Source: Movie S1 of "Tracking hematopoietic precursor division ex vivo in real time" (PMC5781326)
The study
The authors sort blood stem and precursor cells from the bone marrow of Evi1-GFP reporter mice, film them in culture, and use GFP brightness to follow the fate of daughter cells under different culture conditions and genotypes.

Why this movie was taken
It is one of the example movies of GFP+ precursors in culture. The cells carry GFP knocked into the Evi1 gene; the authors use GFP as a surrogate of stem-cell activity. Sorted GFP+ cells were plated in glass-bottomed dishes at 37 °C and 5% CO2 and filmed by wide-field microscopy (40x objective). There is a single panel, in greyscale, which appears to be the GFP channel. The methods give one image every 10 min over 24 h, but the file has 115 frames and no printed clock, so the exact timing is uncertain. No scale bar is visible. The caption does not state the medium or any treatment; the cells are probably wild type apart from the reporter.

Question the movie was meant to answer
If a GFP+ cell divides in culture, how does the GFP brightness of each daughter compare with the mother and with the other daughter?

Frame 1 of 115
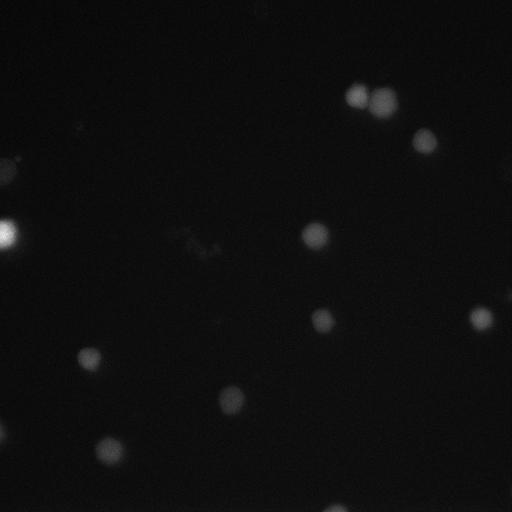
These are blood stem and precursor cells, sorted from mouse bone marrow for activity of the Evi1 gene. Evi1 is a transcription factor that supports stem-cell self-renewal, and in other work its expression is concentrated in stem cells and falls as they differentiate. GFP made from the Evi1 locus therefore serves as a proxy for stemness, though a delayed one, because GFP usually outlasts the transcription that produced it.

When a cell divides, its GFP should be shared between the daughters roughly in proportion to their volume, so sisters should start out similar. A difference that develops later would point to unequal Evi1 activity or GFP loss, and so perhaps to different fates. The experiment follows mothers and daughters to look for this.

At the start, about a dozen cells sit mostly apart, rounded as expected for non-adherent blood precursors. GFP fills each cell fairly evenly, consistent with a freely diffusing reporter. Most cells are moderately bright, but one is far brighter and another is barely visible, so the sorted population already varies in reporter level. No cell shows a cleavage furrow. Two cells of unequal size touch, but they could be sisters or chance neighbours; one frame cannot tell.

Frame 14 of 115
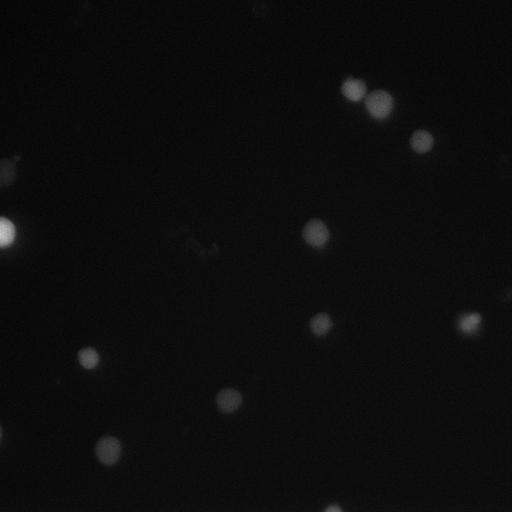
The precursors are not dividing over this interval, which would be about two hours if images were taken every 10 min. They are instead intermittently reshaping, and the cell count is unchanged. The small, isolated left-hand cell pushes out a blunt protrusion around frames 7 to 10, is drawn out to nearly twice its resting length and shifted by about a cell width in frame 11, then is round again close to its old place by frame 12. The smaller partner of the touching pair stretches and recovers in a milder way. Such reversible changes probably reflect actin-driven protrusion and myosin contraction at the cortex, as in other motile blood precursors; the left-hand cell's snap back also suggests that it never fully let go of the glass, so net travel here is small.

By the current frame, another small cell, near the far edge, has become elongated and lobed after staying round. This could be an early cleavage furrow, but it neither enlarged nor separated into two bodies, so a motile shape is more likely.

GFP brightness keeps roughly the same ranking across cells, giving no sign that Evi1 reporter levels have shifted. The touching cells stay unequal in size and now meet less closely, so their relationship remains unresolved.

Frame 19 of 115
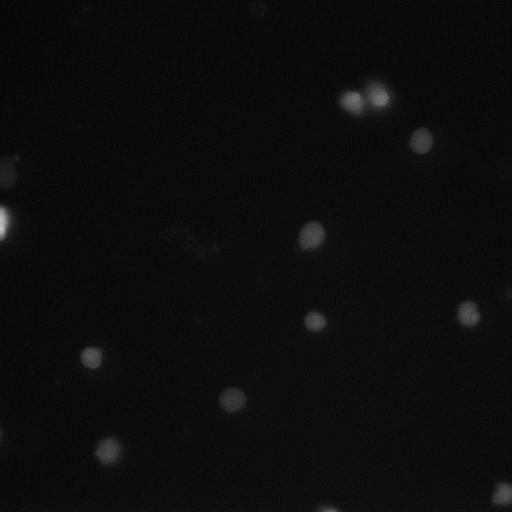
The larger partner of the touching pair contracts abruptly, the first possible sign of a division. It stays broad and evenly filled through frame 18, then in frame 19 has a compact bright core with a hazy halo. Wide-field imaging sums GFP through depth, so the brightening more likely reflects a taller, partly out-of-focus cell than new Evi1 reporter, which could hardly accumulate this much in one frame. It may be rounding for mitosis or dividing along the viewing axis, with one daughter above the other, but a motile contraction would look similar. Two bodies of similar size emerging next would favour division.

Its smaller neighbour stretches away around frame 16 and is back in contact by frame 17, so the pair is only loosely attached. Elsewhere, short protrusions come and go. The lobed cell near the edge becomes compact again without splitting, supporting a motile shape over a furrow. A further cell enters at the lower right from outside the field, adding to the count by migration or drift, not birth.

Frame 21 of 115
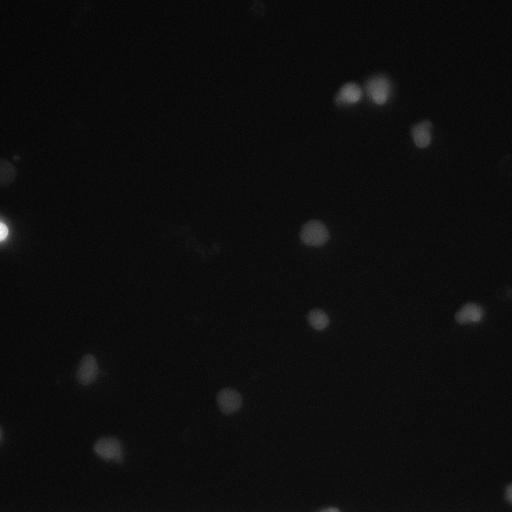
The larger partner of the touching pair has not produced two separate daughters, which weakens the case for division. Its compact core stays hazy in frame 20, then by frame 21 it is broader again, with a sharper lower part and a blurred upper part. That fits one cell changing shape and partly lifting off the glass, although two daughters stacked along the viewing axis would look similar and cannot be excluded.

The central cell shows how quickly reporter brightness can mislead: it contracts and brightens in frame 20, then is broad and dimmer one frame later. Evi1-driven GFP could hardly be made and lost that fast, so cell height or focus is the likelier cause.

Several other precursors reshape too. The round cell just below the pair develops a blunt lobe only in frame 21, and the left-hand cell goes from round to angular to elongated. None splits, so cortical motility remains the best explanation. The cell that came in at the lower right nearly leaves, then returns.

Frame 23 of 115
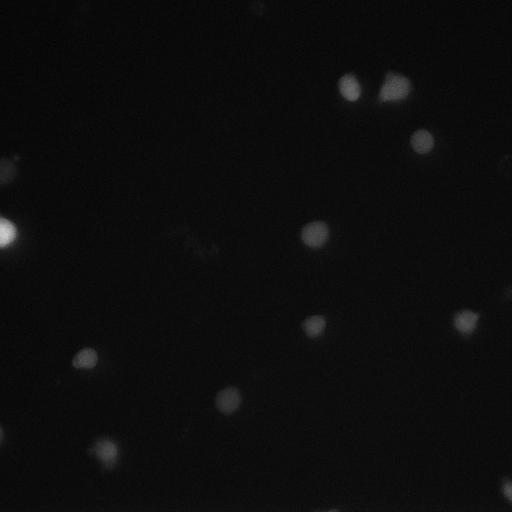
The touching pair comes apart because the larger cell swings its body away. A gap opens in frame 22 and widens by frame 23 to roughly half a cell width, while the smaller cell reshapes but stays nearly in place. No GFP-filled bridge stretches between them, so their contact was probably weak adhesion. A very thin bridge could go unseen, and they could still be sisters from an earlier division.

The larger cell is again one broad, evenly filled body, tapering on the side toward its former neighbour. The tip of that taper lies where the cell's sharp part lay in frames 19 to 21, so it is probably a small adhesive contact that holds the cell while the rest of it moves. This argues strongly against the division suspected at frame 19: the bright, hazy phase was most likely a contraction with partial lifting off the glass.

The cell just below the pair withdraws its lobe within one frame and stays round. The lower-left cell contracts to a compact core with hazy projections, resembling that earlier false alarm, so it is not good evidence of mitosis. No daughters have appeared to compare.

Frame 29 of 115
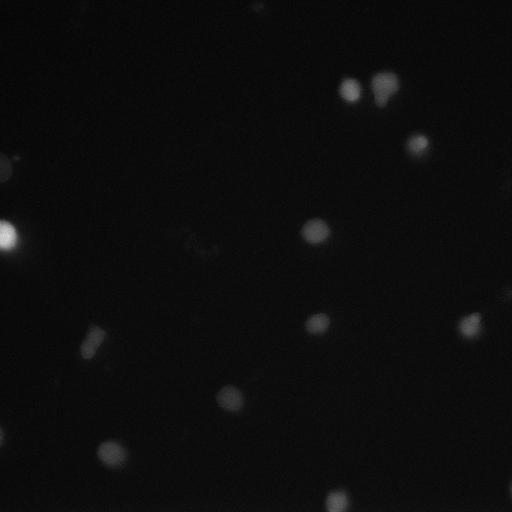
The precursors are still remodelling and shuffling without dividing. The left-hand cell changes most: compact through frame 26, it lengthens in frames 27 and 28, and by frame 29 is a slim, slightly notched rod that has shifted upward. It also dims as it spreads, as expected if the same GFP lies in a thinner cell, so this needs no fall in Evi1 activity. Crawling is the likeliest cause, but the notch could be an early furrow; two lasting bodies would show which.

The former touching pair stays close. The larger cell nearly meets its neighbour again in frame 27, so the earlier separation was local swinging rather than sustained departure. Its taper points in different directions from frame to frame, yet the tip keeps nearly the same place, as expected if one spot sticks to the glass and the body pivots around it.

The cell below them contracts into a hazy core in frame 26, is round in frames 27 and 28, then contracts again. The lower-left cell recovers as one smooth body, confirming that its hazy phase was not mitosis. Another cell comes in across the bottom edge, again not a birth.

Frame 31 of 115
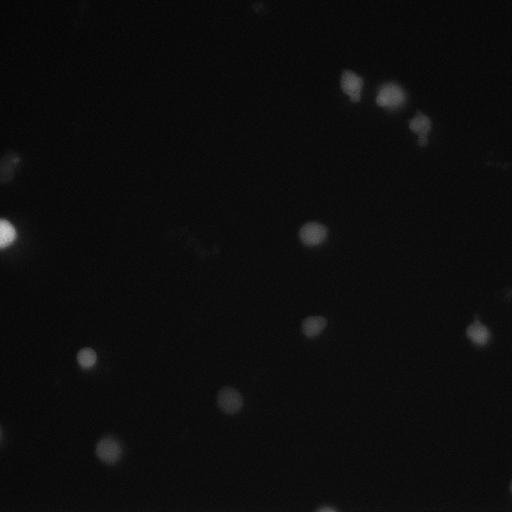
Several precursors now take up a front-rear shape as they crawl. In frame 31 the smaller cell of the former pair, the cell just below the pair and the right-hand cell each carry a knob or tapered tail, and in each case the body has moved away from it. That suggests a uropod, the contracted rear that myosin builds in migrating blood cells, though one frame of movement is thin evidence.

The cell below the pair changes most. It shrinks to a small hazy core in frame 30, then reopens as a dimmer, tailed body closer to the larger cell. Its tail is far smaller than the body, so unequal division is less likely than motility, but a knob that detached and persisted would reopen the question.

The left-hand cell settles its own case: the notched rod becomes one round, brighter body, so the notch was not a furrow. The cell at the bottom edge is leaving the field, a loss by movement rather than death. There are still no daughters to compare.

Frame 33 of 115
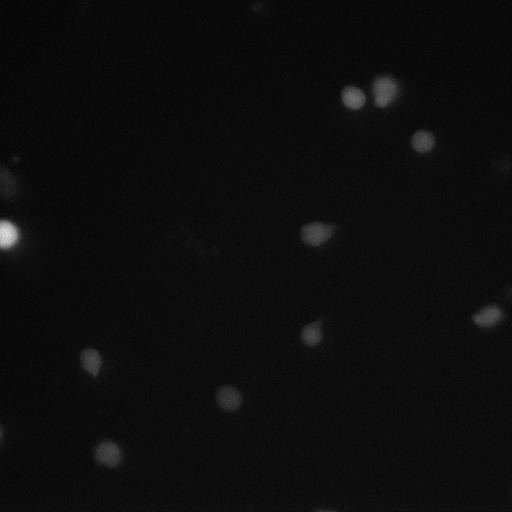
The precursors' knobs and tails now look more like leading protrusions or adhesive anchors than the trailing uropods I suggested at frame 31. The smaller cell of the former pair and the cell just below it each round up by frame 33 about where the knob had been. Either the cytoplasm flowed into a new front, or a stuck tip pulled the body back; one step cannot separate these. The right-hand cell favours the anchor: its tip keeps its place while the body swings from one side of it to another. Each remains one body, so the knob on the cell below the pair was not a small daughter.

New tapers appear in frame 33 on the central cell, the one below it and the left-hand cell, showing that polarity is being set up and lost almost frame by frame. The left-hand cell dims as it broadens, again plausibly geometry rather than Evi1 loss. The larger pair cell keeps a small lower lobe for two frames, worth watching, but without a clear furrow.

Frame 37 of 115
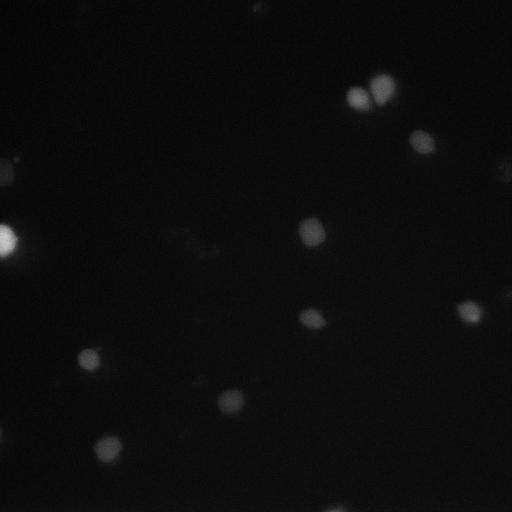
The cell below the pair comes closest yet to looking like a division, but it remains one cell. It narrows at a waist in frame 35 and becomes a clear two-lobed dumbbell in frame 36, then is a single rounded body in frame 37. A failed cytokinesis could also re-merge, but the fast reversal and lack of prior mitotic swelling favour motility. The smaller lobe stays where the cell had rested while the main body reaches toward the pair, then returns to it. This supports the stuck-tip explanation from frame 33, with an adhesive rear anchor probably recoiling the cell through cortical tension.

The larger pair cell's lower lobe deepens in frame 35, then shrinks back to a taper, so it was not a daughter either. Its smaller neighbour returns almost into contact. The central cell rounds up and stays compact. There are still no daughters, and brief dimming during stretching is no evidence of Evi1 loss.

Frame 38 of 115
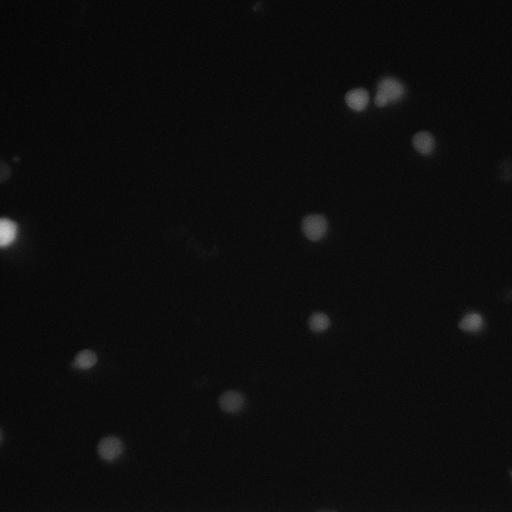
The larger cell of the former pair is again moving off and leaving a knob behind, which fits the stuck-tip explanation better than division. Its body shifts away from its neighbour and becomes hazier, probably lifting partly off the glass, while a small, GFP-filled lobe stays about where its taper ended in frame 37. An adhesive anchor held while the cortex contracts around the rest of the cell would do this. The lobe is much smaller than the body and joined to it by a broad neck, so a very unequal division is unlikely, though a lobe that pinched off and persisted would change that.

Polarity elsewhere remains short-lived. The smaller neighbour, the cell below the pair and the one below the central cell round up, while the left-hand cell loses a thin projection on one side and gains a taper on the opposite side. The brightest cell shifts along the edge, still far above the others in reporter level. There are no daughters yet.

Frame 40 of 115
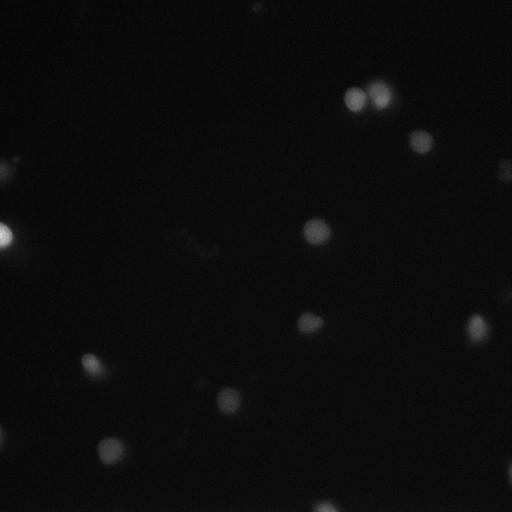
The larger cell of the former pair draws its body back over its lobe, so the lobe was not a daughter, and the "moving off" I described at frame 38 was only a brief excursion. In frame 39 the cell is a vertical body with a sharp lower part and a hazy upper part. By frame 40 it is compact, sits where the lobe had been and almost touches its neighbour. This fits recoil toward a stuck tip, though cytoplasm flowing into a new front would look similar.

The left-hand cell shows the same kind of partial attachment: nearly round in frame 39, it then elongates with one sharp end and one blurred end, probably because the blurred end has lifted out of focus. The cell below the central one shifts away from a new taper, again without a furrow.

Cells appear or advance at the bottom and lower right edges, while the brightest cell is slipping out of view, so its Evi1 reporter may soon be lost to tracking. There are still no daughters to compare.

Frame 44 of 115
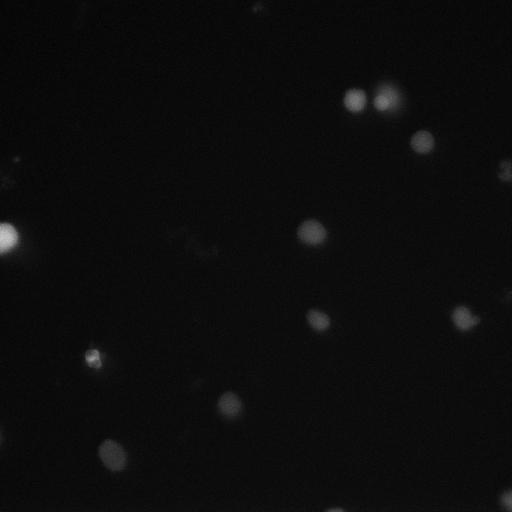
Two precursors seem to be dying. The very dim cell at the left edge turns ragged and brighter through frame 42, is only a smear in frame 43, and by frame 44 is a faint, patchy remnant in the same place. Emptying that fast fits membrane rupture rather than Evi1 shutdown, although the cell lies partly outside the field.

The left-hand cell may be following. It rounds up in frames 41 and 42, is smaller with a hazy rim in frame 43, and by frame 44 is a small, bright, angular body whose GFP is broken into patches with darker gaps. Its total GFP has not changed, so the brightening is crowding into less volume, not new Evi1 reporter. Earlier contractions left the reporter smooth, so this looks more like apoptotic shrinkage and blebbing. A crumpled motile cell is still possible; recovery of a smooth outline would rule against death.

The larger pair cell keeps a small, sharp lobe near its neighbour while its hazy body swings to the other side in frame 43 and back in frame 44. That supports an anchored tip with the rest lifted off the glass, although a persistent small daughter is not excluded. The right-hand cell shifts inward, leaving a knob behind.

The brightest cell, which I expected to lose, is back partly in view. No separated daughters are visible.

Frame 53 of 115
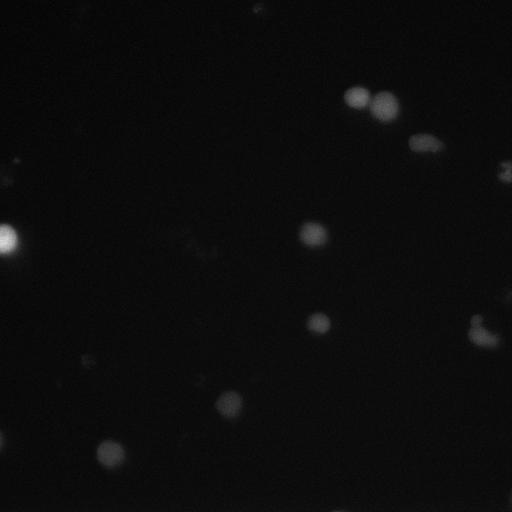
The left-hand cell dies, confirming the suspicion at frame 44. Its shrunken, patchy body becomes swollen, smooth and dim in frame 45, having lost about a third of its GFP, and from frame 46 only a faint remnant with about a tenth persists at the same spot. Loss this fast fits a ruptured plasma membrane leaking soluble GFP. In other work, apoptotic cells that no phagocyte removes go on to permeabilise in this way, called secondary necrosis [PMC8720079]; a more directly lytic death is not excluded. Evi1 shutdown could not empty a stable reporter so quickly, so this loss says nothing about stemness.

The right-hand cell strengthens the stuck-tip model. Its knob at frame 44, its compact core at frames 47 and 49, and its necked knob at frame 53 all occupy the same place while the body swings around it, as expected for one adhesive site on the glass. The knob is still too small and attached to count as a daughter.

The larger pair cell becomes one round body by frame 49, so its lobe was not a daughter, and stays against its neighbour. No division is visible.

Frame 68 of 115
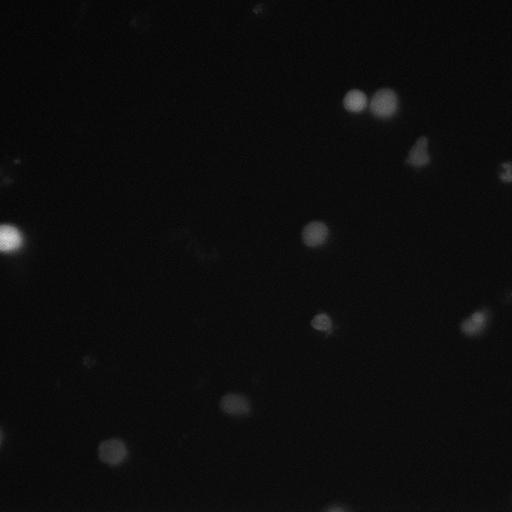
The precursors are mostly quieter but still do not divide, over about two and a half hours if the interval is 10 min. The former pair and the central cell stay nearly round and in place, with no furrow, and their GFP ranking holds, so Evi1 reporter levels show no clear shift. The dim cell nearest the lower-left one is the exception: round until about frame 55, it bends and becomes two-lobed around frames 56 to 64, but never leaves two bodies, so it has probably begun to crawl.

The right-hand cell keeps turning around its stuck tip. Its knob at frame 53, compact core at frame 61, sharp end at frame 63 and bright spot at frame 68 nearly coincide, so this adhesion probably lasts through the interval while the hazy body swings around it.

The cell below the pair is round in most frames from 55 to 67, then becomes tapered by frame 68, showing that it can still repolarise after resting.

The cell below the central one now needs watching: ragged from frame 66, by frame 68 it has uneven GFP and small projections, though it has lost almost none of its total GFP. This resembles the left-hand cell just before it died, but could be a motile contraction; recovery of a smooth outline would favour motility.

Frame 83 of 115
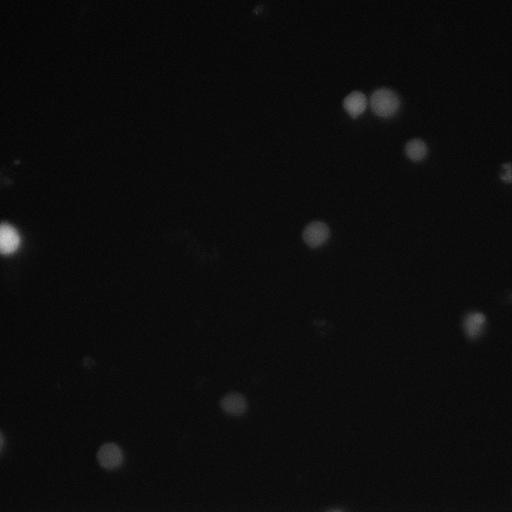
The ragged cell below the central one dies, settling the doubt raised at frame 68. It is still patchy and full of GFP in frame 69, swells and dims in frame 70 and is almost empty in frame 71, about 20 minutes later if frames are 10 minutes apart; a faint remnant stays in place. As with the left-hand cell, uneven GFP and raggedness come first, then brief swelling and emptying, which fits apoptotic collapse followed by membrane rupture, not Evi1 shutdown. Repeated losses of this kind suggest that culture is not supporting every precursor, though light damage could contribute.

The survivors still do not divide. The dim cell nearest the lower-left one is two-lobed in frame 71 but a single body again by frame 72, and the cell below the pair becomes lobed in frames 78, 79 and 81, then round. Neither leaves two bodies, so motility explains both. The right-hand cell's knob keeps nearly the same place while its body swings around it, supporting a lasting adhesion.

A new cell crosses the upper field between frames 71 and 74, covering about four to six cell widths per frame. It enters at the top edge, so it is a visitor, crawling fast or drifting while loosely attached, not a daughter.

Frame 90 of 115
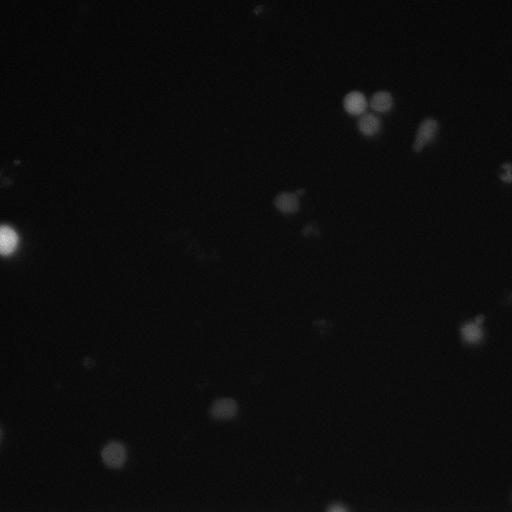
The larger cell of the former pair divides, giving the first convincing daughters. It is one large, round cell through frame 87, and by frame 88 two smaller bodies of similar size sit in its place. They stay separate through frame 90 while the lower one shifts under the old neighbour. In frame 88 the sisters carry about 48% and 50% of the mother's total GFP, so almost all of it was passed on and shared within about 5%. Each looks about a quarter dimmer at its centre than the mother. Halving the volume at unchanged GFP concentration would do just this, because a half-volume sphere is about a fifth thinner and wide-field imaging sums GFP through depth. There is no clear asymmetry in Evi1 reporter so far, but inherited GFP could hide an early difference in Evi1 activity.

The central cell dies too. It breaks in frame 85 into a patchy lobe and a compact, smooth one, and keeps its total GFP as a compact body with small fragments through frame 89. By frame 90 the body has vanished and only a faint remnant lies where the fragments were, consistent with apoptotic blebbing and rupture. The intact cell beside it has the dimness and total GFP of the motile visitor that came in at frame 89, and too little to be the lost cell, so it is almost certainly that visitor.

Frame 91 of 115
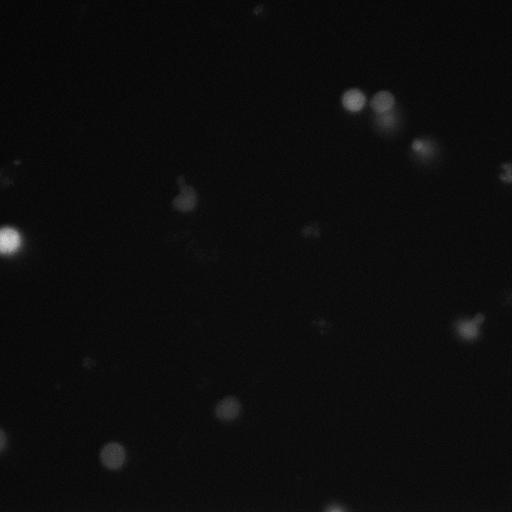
The new sisters stay in contact but now sit at different heights. The lower one swings out from under the old neighbour, stays against its sister and turns hazy, while the sister keeps its place with a sharp outline. The lower daughter has probably lifted off the glass, because defocus spreads its GFP; the two together still hold about the mother's amount. Its fainter look is no evidence of unequal Evi1 activity, and a fair comparison of the two must wait until both are in focus.

The cell below the pair shows the stuck-tip behaviour clearly: its tapered end at frame 90 becomes a small, sharp knob in almost the same place, while the body pivots around it and blurs. The knob is an anchor, not a daughter.

The motile visitor has left the central remnant and now lies about four cell widths to its left of where it was, equally dim and still knobbed, with its total GFP almost unchanged. It is crawling fast or drifting while loosely attached. The remnant stays put, which again separates the visitor from the central cell's death.

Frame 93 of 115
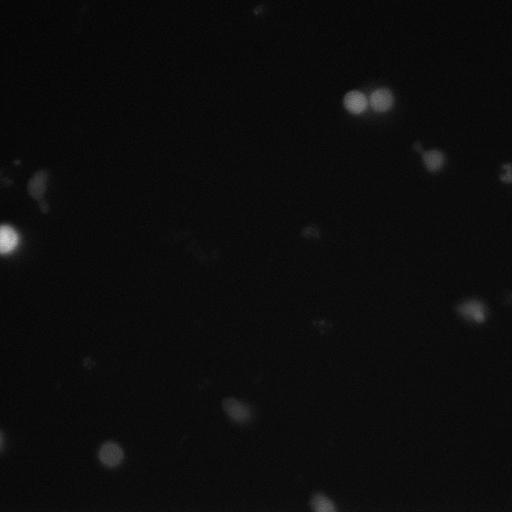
Both new daughters are still present, but one has become hidden. The hazy daughter sits below its sister through frame 92, and by frame 93 the sister is brighter with no third body in view. The total GFP of the cluster has not changed since the division, so the missing daughter has not floated away or died; it has slipped over or under its sister, adding blurred GFP along the viewing axis. Re-fusion after failed cytokinesis is less likely because the visible cell has not enlarged to the mother's size. This brightening is no evidence of renewed Evi1 activity, so the comparison waits again.

The motile visitor travels leftward about two to three cell widths per frame, while the debris stays put. Its knob points ahead in frame 92 and behind in frame 93, so the knob does not reliably mark its rear; crawling is likely, though drift remains possible.

The cell below the pair and the right-hand cell each pivot around a nearly stationary tip. The former's thin neck now shows the tether clearly.

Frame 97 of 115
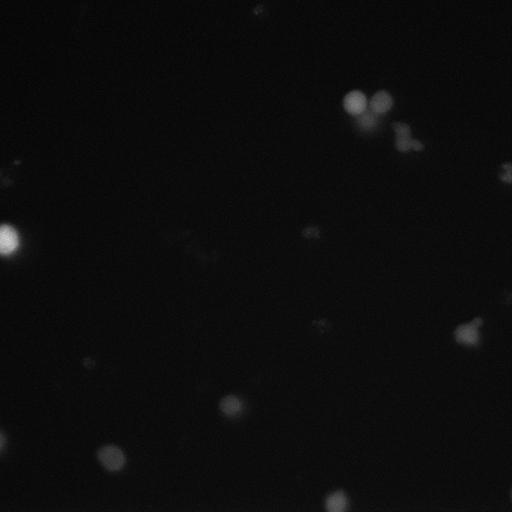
The hidden daughter is still a separate cell, so the division was completed and re-fusion is now unlikely. It reappears as a hazy body in frame 94, overlaps its sister again in frame 95, then emerges on one side in frame 96 and between sister and old neighbour in frame 97. It is probably rolling over the pair, loosely adherent and out of focus. The sister dims again when uncovered, confirming that its brightening at frame 93 was summed GFP. The daughters' Evi1 reporter levels still cannot be compared fairly.

The cell below the pair recoils to where its knob was anchored and rounds up by frame 95, then becomes three-lobed and dimmer in frame 97. Its lobes stay joined and evenly filled, favouring motility, but blebbing before death is possible. The right-hand cell's knob barely moves while its body passes over and around it, again marking an anchor. The fast visitor is no longer visible by frame 94, having probably left across the nearby edge.

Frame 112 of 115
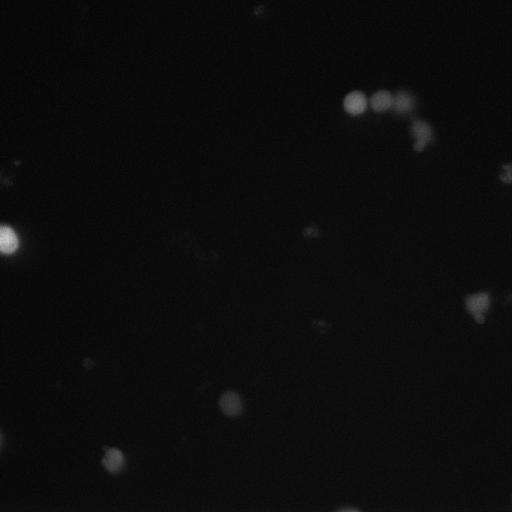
The two daughters persist as separate cells, and the mobile one repeatedly comes into focus, so the comparison becomes fairer. It is hazy in frame 99, sharp and round in frame 100 and from 102 to 107, hazy in 108, sharp again in 109 and 110, then hazy by 112 as it moves around the dimmer of the two stationary cells. The brighter stationary cell has held nearly twice the GFP of either throughout and has never changed, so it is the old neighbour, and the other two must be the daughters, even if their overlaps hide which is which. In focus, the mobile daughter carries about a tenth less total GFP than the stationary one. Part of that gap may be light from the touching neighbour, so it is too small to call unequal Evi1 activity.

The cell below the pair becomes smooth and round in frames 100 and 102, arguing against the pre-death blebbing considered at frame 97. It later reshapes again, with one tip or knob returning to nearly the same place while the body swings from side to side, as expected for a lasting anchor. The right-hand cell likewise pivots to the opposite side of its knob.

The lower-left cell turns ragged in frames 108 and 109 and smaller, brighter and uneven by frame 112. This resembles the earlier pre-death collapses, but its total GFP is unchanged, so motile contraction remains possible.

